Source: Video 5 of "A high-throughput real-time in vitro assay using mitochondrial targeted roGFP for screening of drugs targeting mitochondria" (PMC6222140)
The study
The authors make human cancer cell lines that stably express a redox-sensitive GFP in the mitochondria (mt-roGFP), and test it by live imaging and flow cytometry as a sensor of mitochondrial damage by drugs.

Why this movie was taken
It is the source of a single-region measurement. U2OS osteosarcoma cells with mt-roGFP were stained with TMRM, treated with camptothecin (30 µM in the matching figure) and filmed by confocal microscopy. mt-roGFP is excited at 405 and 488 nm; a higher 405/488 ratio means more oxidised. TMRM (red) is retained by mitochondria with a membrane potential. Panels are unlabelled; probably: top left, merged fluorescence; top right, transmitted light (DIC); bottom left, pseudocoloured ratio (no colour key); bottom right, TMRM. The green box (ROI.01) marks the measured region. Printed clock 0 to about 1 h 57 min; its relation to drug addition is not stated. Scale bar 25 µm.

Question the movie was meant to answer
In the boxed region, do the roGFP ratio and TMRM signal change over time, and how are any changes related in time?

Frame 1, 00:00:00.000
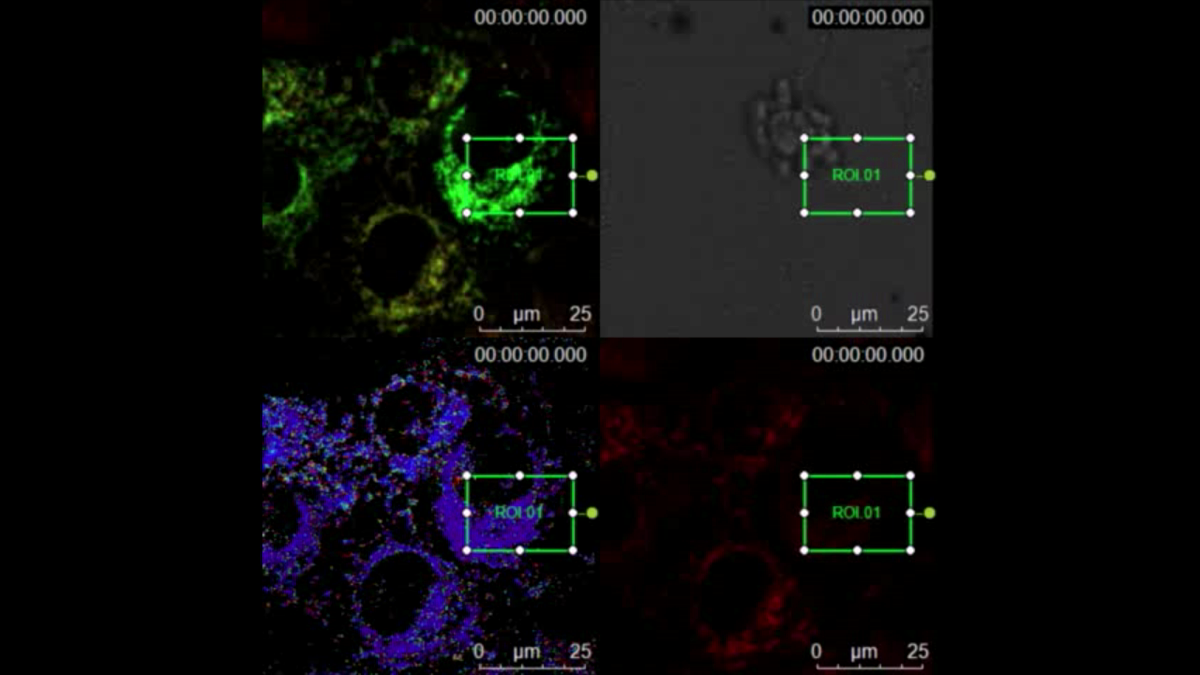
These U2OS cells carry roGFP in the mitochondrial matrix, so the sensor marks the organelles packed around each dark, unlabelled nucleus. Normally, the respiratory chain pumps protons out of the matrix, and the resulting negative potential draws in cationic TMRM. NADPH-fed glutathione and thioredoxin systems keep matrix thiols reduced; the roGFP cysteine pair follows the glutathione pool, and its oxidation raises the 405/488 ratio. Camptothecin traps topoisomerase I on DNA. In other work, the resulting breaks can trigger BAX/BAK permeabilisation of the outer mitochondrial membrane; in HeLa cells, depolarisation coincides with the cytochrome c release that marks it (PMC5520905). The experiment asks whether and in what order loss of potential and matrix oxidation occur here.

At clock zero, the boxed cell has the strongest sensor signal, in a dense crescent beside its nucleus, and a nearly uniform ratio. That ratio is probably low, hence reduced: it has no key here, but sister recordings start near the same value and move away from it after an uncoupler. The speckled values in dimmer cells probably reflect noise. TMRM in the boxed mitochondria is weak but clearly above background, roughly 40% of the level in the cell below and close to that of the cell at the left edge, so there is a potential to lose; weaker dye loading or a lower potential could explain the difference. A knobbly, rounded body beside the box could be a dying cell, so zero need not mean an undamaged population.

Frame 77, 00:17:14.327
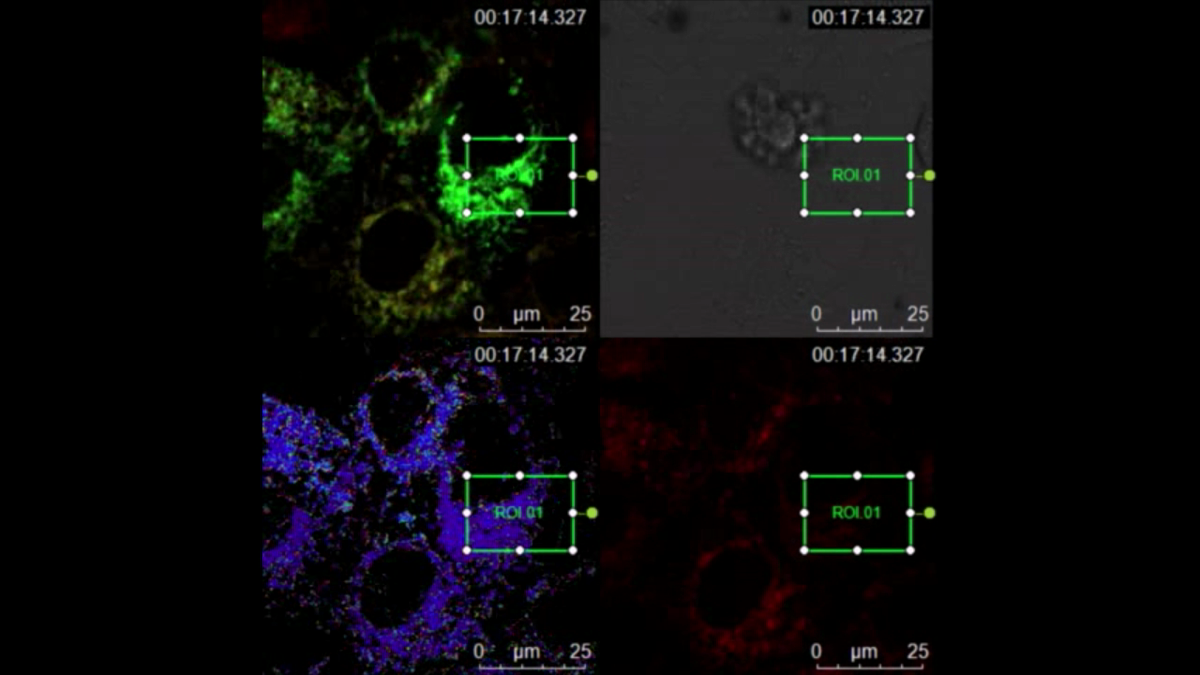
The boxed cell's mitochondria show no oxidation over these 17 minutes: the ratio stays as uniform as at the start while the organelles remain clustered in a bright crescent. The matrix glutathione system is therefore probably still keeping roGFP near its initial state. TMRM also persists there, weak but close to its starting level, so the potential is probably held as well.

In the cell below, TMRM fades modestly after about 6 minutes, by roughly 15%, with no change in its roGFP brightness or ratio. Slight depolarisation, dye redistribution or bleaching could do this. The cell above keeps its average ratio and TMRM, so its speckled ratio values are better read as noise than as oxidation.

The rounded body keeps extending and reshaping its lobes, ending with broader ones. Such blebbing, typically driven by actomyosin contraction pushing membrane off its cortex, strengthens the view that this is a dying cell rather than inert debris. At the field edge beyond the box, a flat cell margin gives way to a thick, rounded outline by 14-17 minutes, and the TMRM lying there retreats along the edge. This cell is probably rounding up and shifting out of view, although loss of potential cannot be excluded.

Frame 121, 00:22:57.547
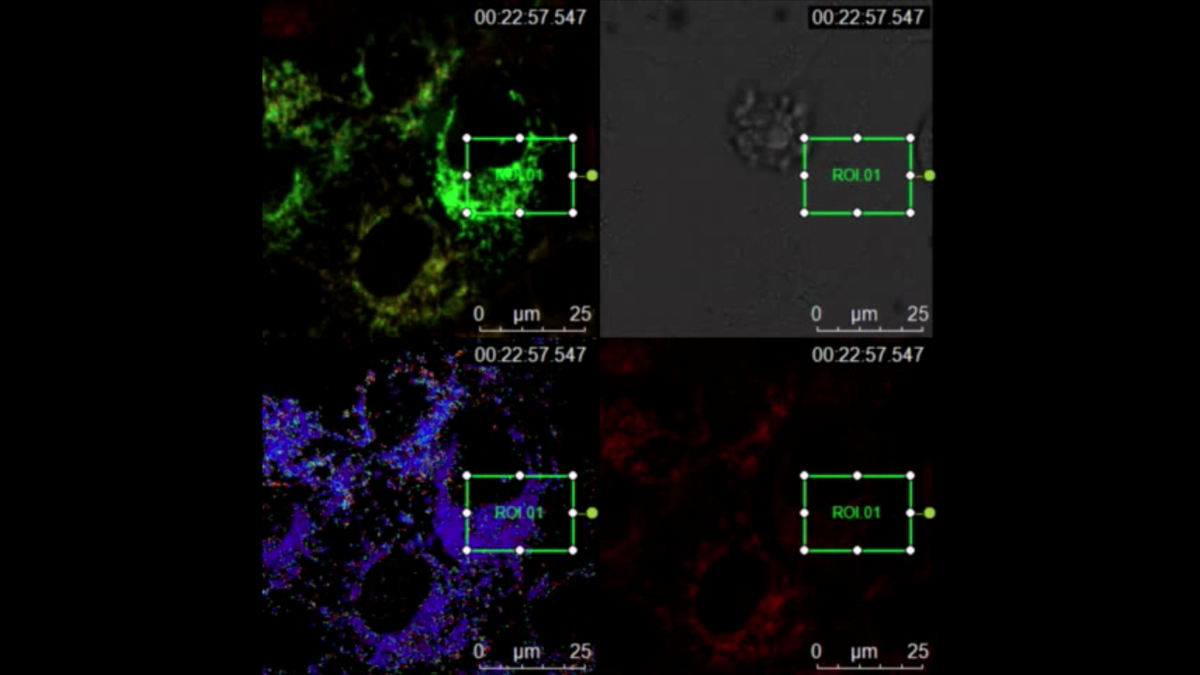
The boxed cell still holds its matrix redox state. Its roGFP ratio remains uniform at the starting value while the mitochondrial crescent loosens slightly and follows the nuclear outline more closely, which suggests organelle movement or a small focus change rather than oxidation. Its weak TMRM also stays near the starting level, so neither redox state nor potential has changed yet.

In the cell above, mitochondria redistribute: the ring around the nucleus opens on its lower side, leaving a thin strand on one flank and a denser band on the other. That band keeps TMRM, so these mitochondria probably remain polarised. Divergent ratio values appear mainly along the thinning rim, where little sensor remains, so noise is likely.

The rounded body extends a long lobe by 20 minutes, then by 23 minutes has become more compact with many small knobs. Such extension and retraction suggest an actomyosin cortex still working, and so energy still available, in this probably dying cell.

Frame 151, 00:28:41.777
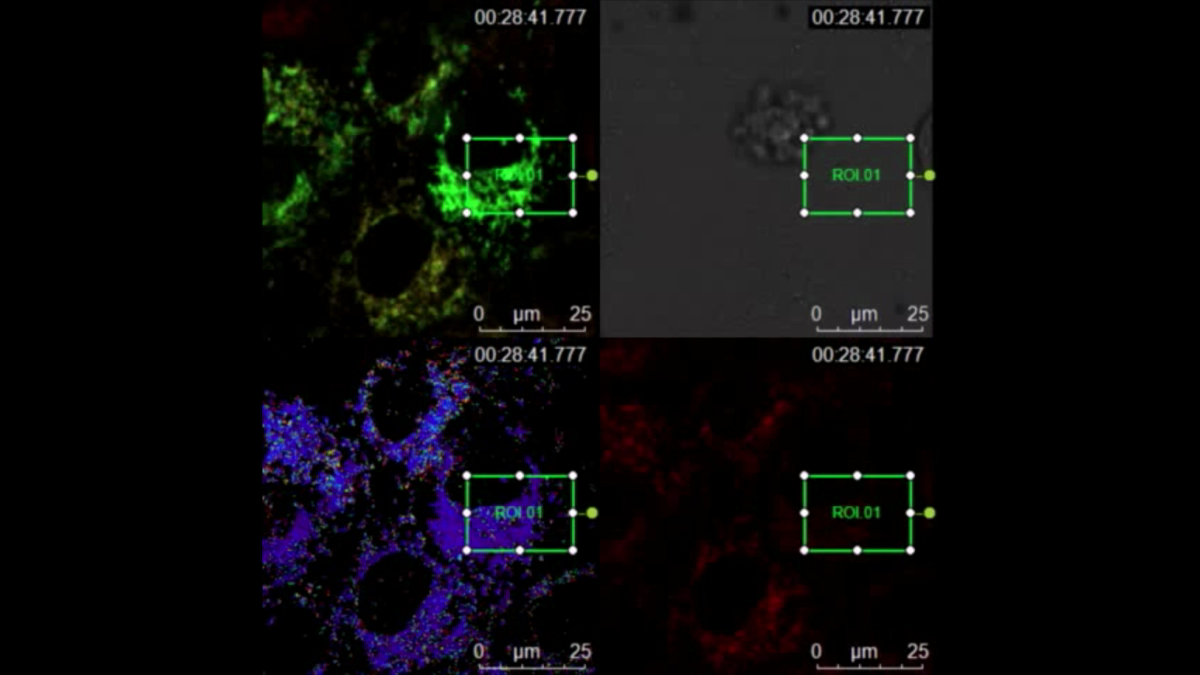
The boxed cell's mitochondria still show no net oxidation almost half an hour into the recording: the roGFP ratio stays uniform while the crescent rearranges into a coarser, more strand-like network along the lower side of the nucleus. Organelle movement or a small focus change could do this without a redox change. Weak TMRM still follows the crescent at about its starting level, so these mitochondria probably keep what potential they had.

In the cell above, mitochondria again border the lower side of the nucleus, nearly closing the ring that had opened. The earlier opening was therefore reversible, which fits moving mitochondria or a shifting optical section better than permanent loss. TMRM persists in the dense flank, and the ratio stays mixed without a clear trend.

The cell below keeps TMRM in its main mitochondrial mass, although its perinuclear rim becomes patchier, so it has not collapsed its potential. The rounded body continues to bleb, now carrying distinct round knobs around its edge.

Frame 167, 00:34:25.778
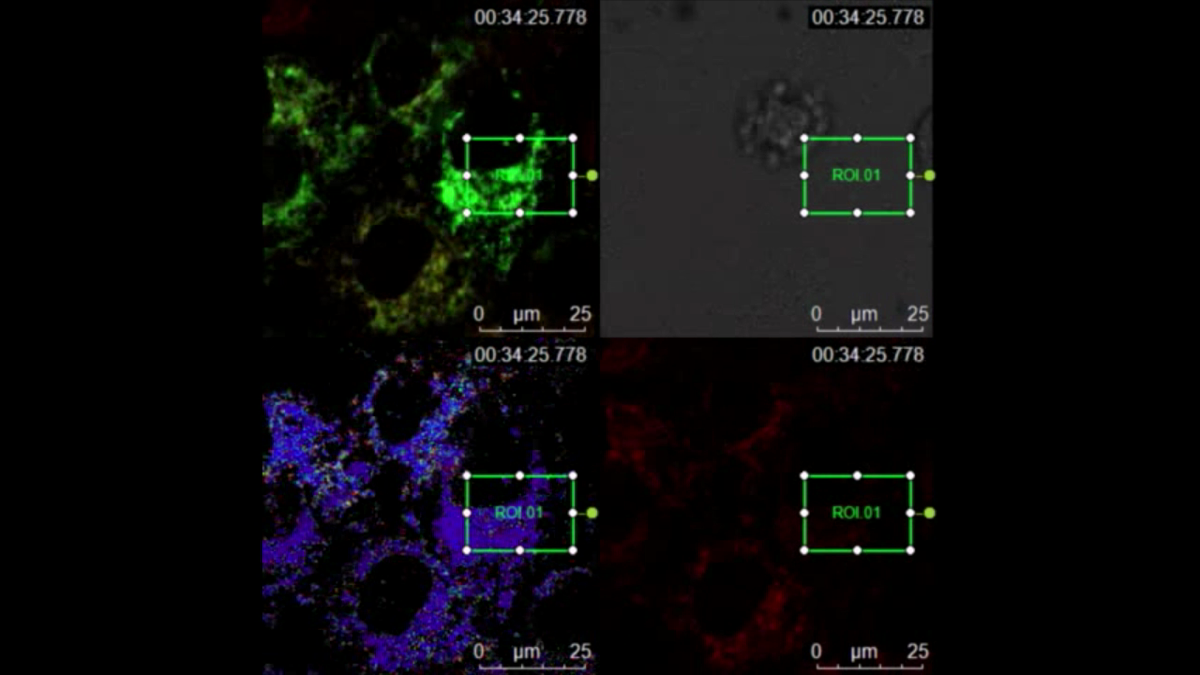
The boxed cell still keeps its matrix redox state: the roGFP ratio stays uniform near its starting value, and the few deviating specks inside the crescent at 31.5 minutes have mostly gone by 34 minutes. Real oxidation would be expected to spread or persist, so these specks are probably noise. The mitochondria meanwhile keep rearranging, with fine threads below the crescent visible at 31.5 minutes and a blurrier, more clumped group there at 34 minutes. Movement or a focus shift could explain this, so it is not good evidence of fragmentation. TMRM there stays weak but well above background, with only small fluctuations.

Neighbouring cells still hold a membrane potential. TMRM marks strand-like mitochondria in the cell above and the one to its left, and persists in the main mass of the cell below, although its upper perinuclear rim is fainter. Neither population shows a sustained ratio shift.

The rounded body changes from a knobbly outline to a more compact, granular one by 34 minutes, probably as blebs retract, though a change of focus could contribute.

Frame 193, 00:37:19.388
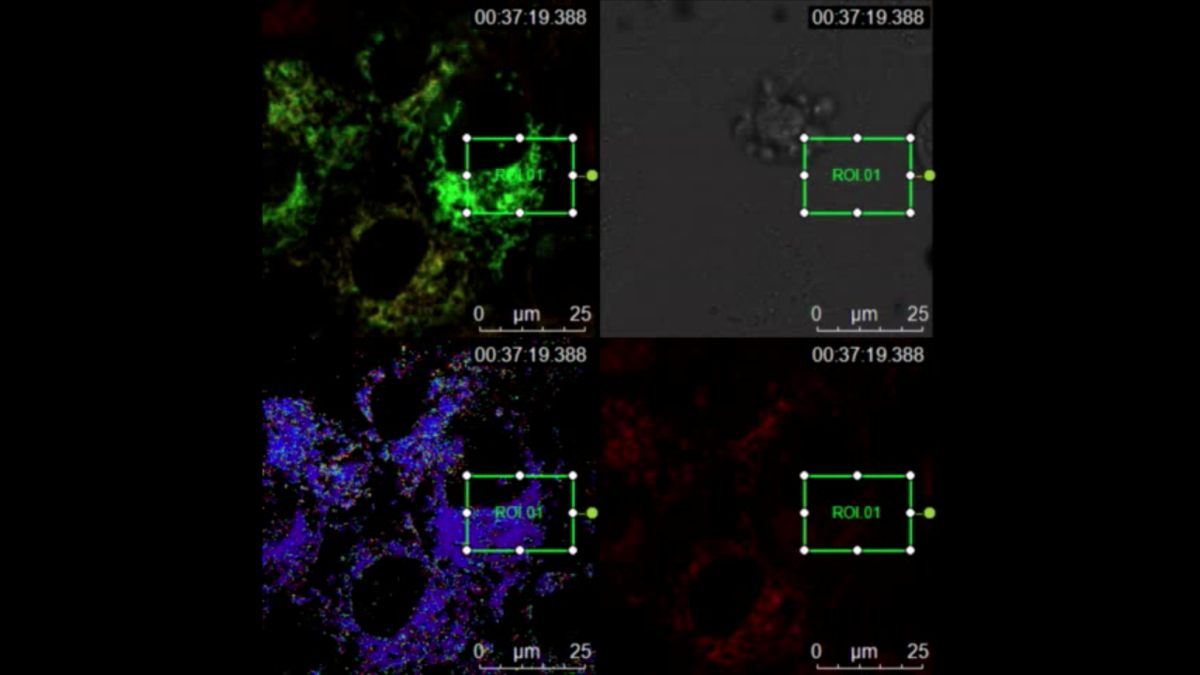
The boxed cell still holds its matrix redox state: the roGFP ratio stays uniform through the dense crescent, so this three-minute step brings no sign of oxidation. Its mitochondria again show as fine threads below the crescent and as a branched strand beside the nucleus. A fragmented network would be unlikely to rebuild this fully in three minutes, so the clumping at 34 minutes was probably mostly a focus effect. Its weak TMRM is unchanged too.

In the cell above, the mitochondrial ring opens again at its lower flank, leaving a short wedge on one side, while the denser band keeps TMRM and so probably its potential. The cell below also retains TMRM in its main mass; its ratio looks more speckled, but the average does not move, which fits noise better than oxidation.

The rounded body pushes out discrete round knobs again after its compact phase. This renewed blebbing suggests its cortex can still contract, so the compaction was not a final collapse.

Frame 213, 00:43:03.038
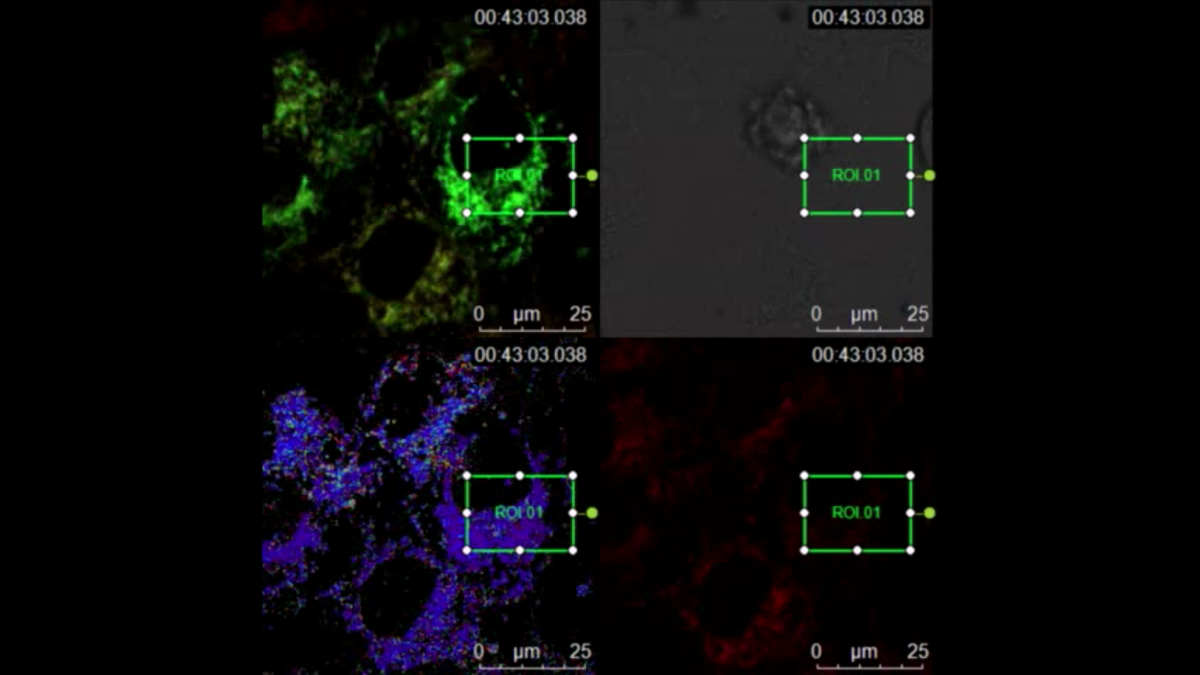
The boxed cell still maintains its matrix redox state at 43 minutes: its mitochondria now wrap the lower half of the nucleus as a cup with arms up both flanks, yet the roGFP ratio stays uniform throughout. The threads seen at 40 minutes look shorter and more granular at 43, but mitochondria in neighbouring cells blur at the same time, so a shared focus change is likelier than fragmentation. Weak TMRM still outlines the cup at about its starting level, so neither potential nor redox state has moved.

The neighbours probably stay polarised, since TMRM persists in the dense band of the cell above and the main mass of the cell below. In the cell above, a faint mitochondrial rim again nearly encircles the nucleus; divergent ratio values cluster along its dimmest part, which again suggests noise.

The rounded body loses its discrete knobs and becomes compact with a finely beaded edge, probably by retracting blebs, though defocus may soften them.

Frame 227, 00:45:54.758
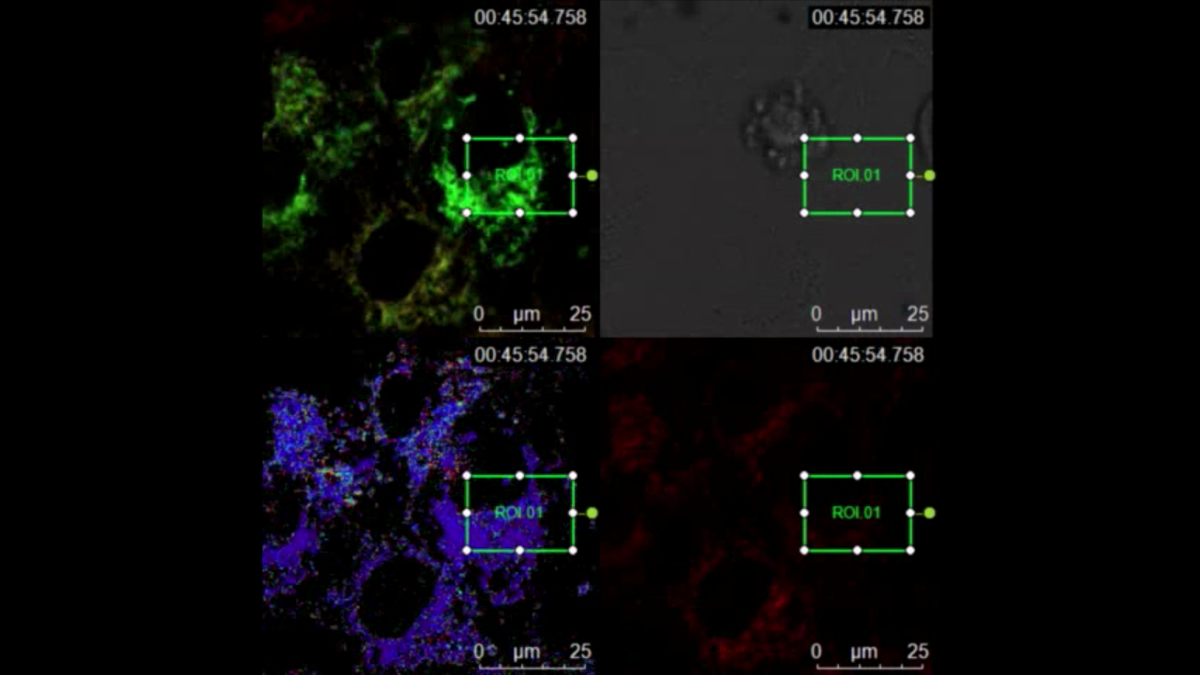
The boxed cell still keeps its matrix redox state: the roGFP ratio remains uniform through the crescent, even as the mitochondrial arm on one flank of the nucleus breaks into isolated pieces. Below the crescent, the mitochondria again resolve as fine, looping threads. Their return supports defocus rather than fragmentation at 43 minutes, and the missing arm may likewise have moved or left the optical section. TMRM there remains weak but steady.

In the cell below, TMRM and the ratio both hold over this step, so it probably stays polarised and reduced. A small patch beside the cell to the left shows more divergent ratio values; its sensor is dim, so local oxidation is only a weak possibility.

The rounded body again carries distinct knobs, now spaced around its edge, consistent with renewed blebbing by a still-contractile cortex, though sharper focus may help reveal them.

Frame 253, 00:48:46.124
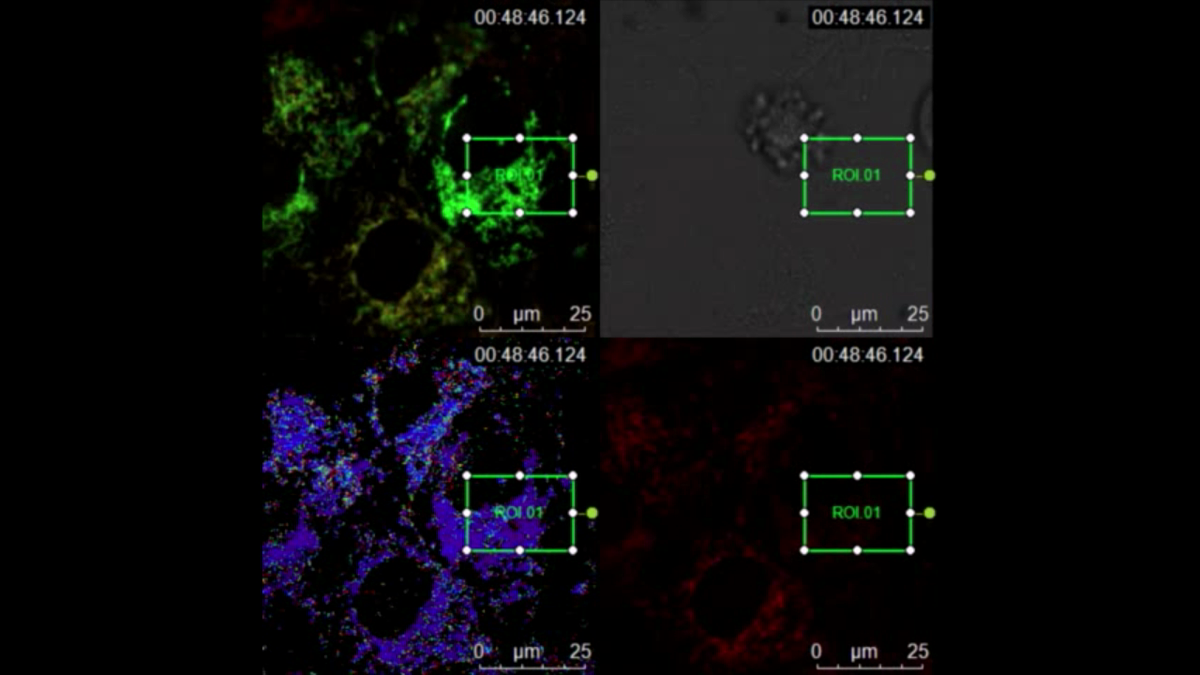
The boxed cell still maintains its matrix redox state. Its roGFP ratio stays largely uniform while the mitochondria pack into a denser crescent along the lower side of the nucleus, and the scattered deviating specks within it look like noise. On the flank where the arm had broken into pieces, a bright, continuous strand now lies. Mitochondria moving or re-entering the optical section therefore explain those gaps better than permanent fragmentation. The looping threads below the crescent now appear as shorter pieces, which a focus change could also produce. TMRM there dips slightly but stays far above background, too little to call a loss of potential.

The cell below probably stays polarised, since TMRM still marks its main mass without dimming. In the small patch beside the cell to the left, the divergent ratio values become more scattered rather than spreading as a block, giving local oxidation little support.

The rounded body draws its spaced knobs into a tighter, beaded cluster, probably continuing its cycle of bleb extension and retraction.

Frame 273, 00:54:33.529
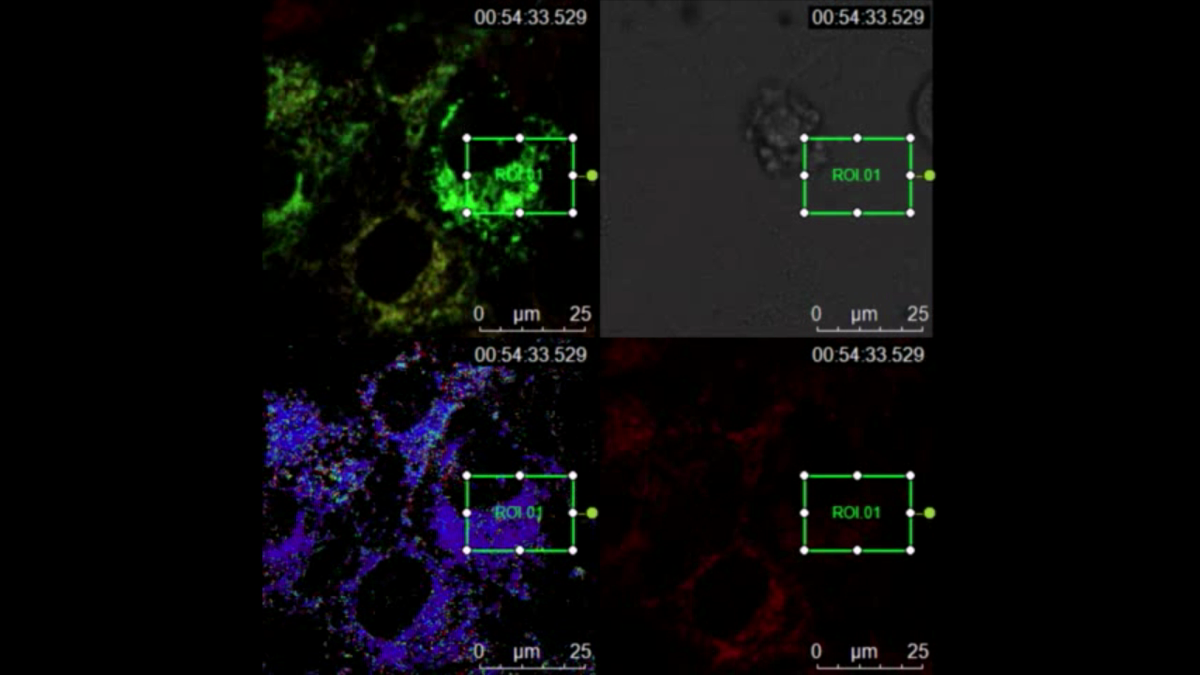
The boxed cell still maintains its matrix redox state: a few deviating ratio specks appear in the crescent at about 51.7 minutes but have mostly gone by 54.5, so they are better read as noise than as oxidation. Its mitochondria form a compact cup under the nucleus, and those below it now look like separate rounded dots rather than threads. Fission or swelling could do this, but mitochondria in neighbouring cells blur too, so defocus remains at least as likely unless the dots persist when focus sharpens. TMRM there is back at its starting level after the slight dip, so these mitochondria probably still hold their modest potential.

In the cell above, the dense mitochondrial band extends a tongue toward the cell below by 51.7 minutes and keeps it at 54.5. TMRM follows this tongue, so the mitochondria there probably remain polarised. The cell below also retains TMRM along its nuclear flank, without a sustained ratio shift.

The rounded body becomes more compact, with round knobs against its central mass, probably as its blebs continue to remodel.

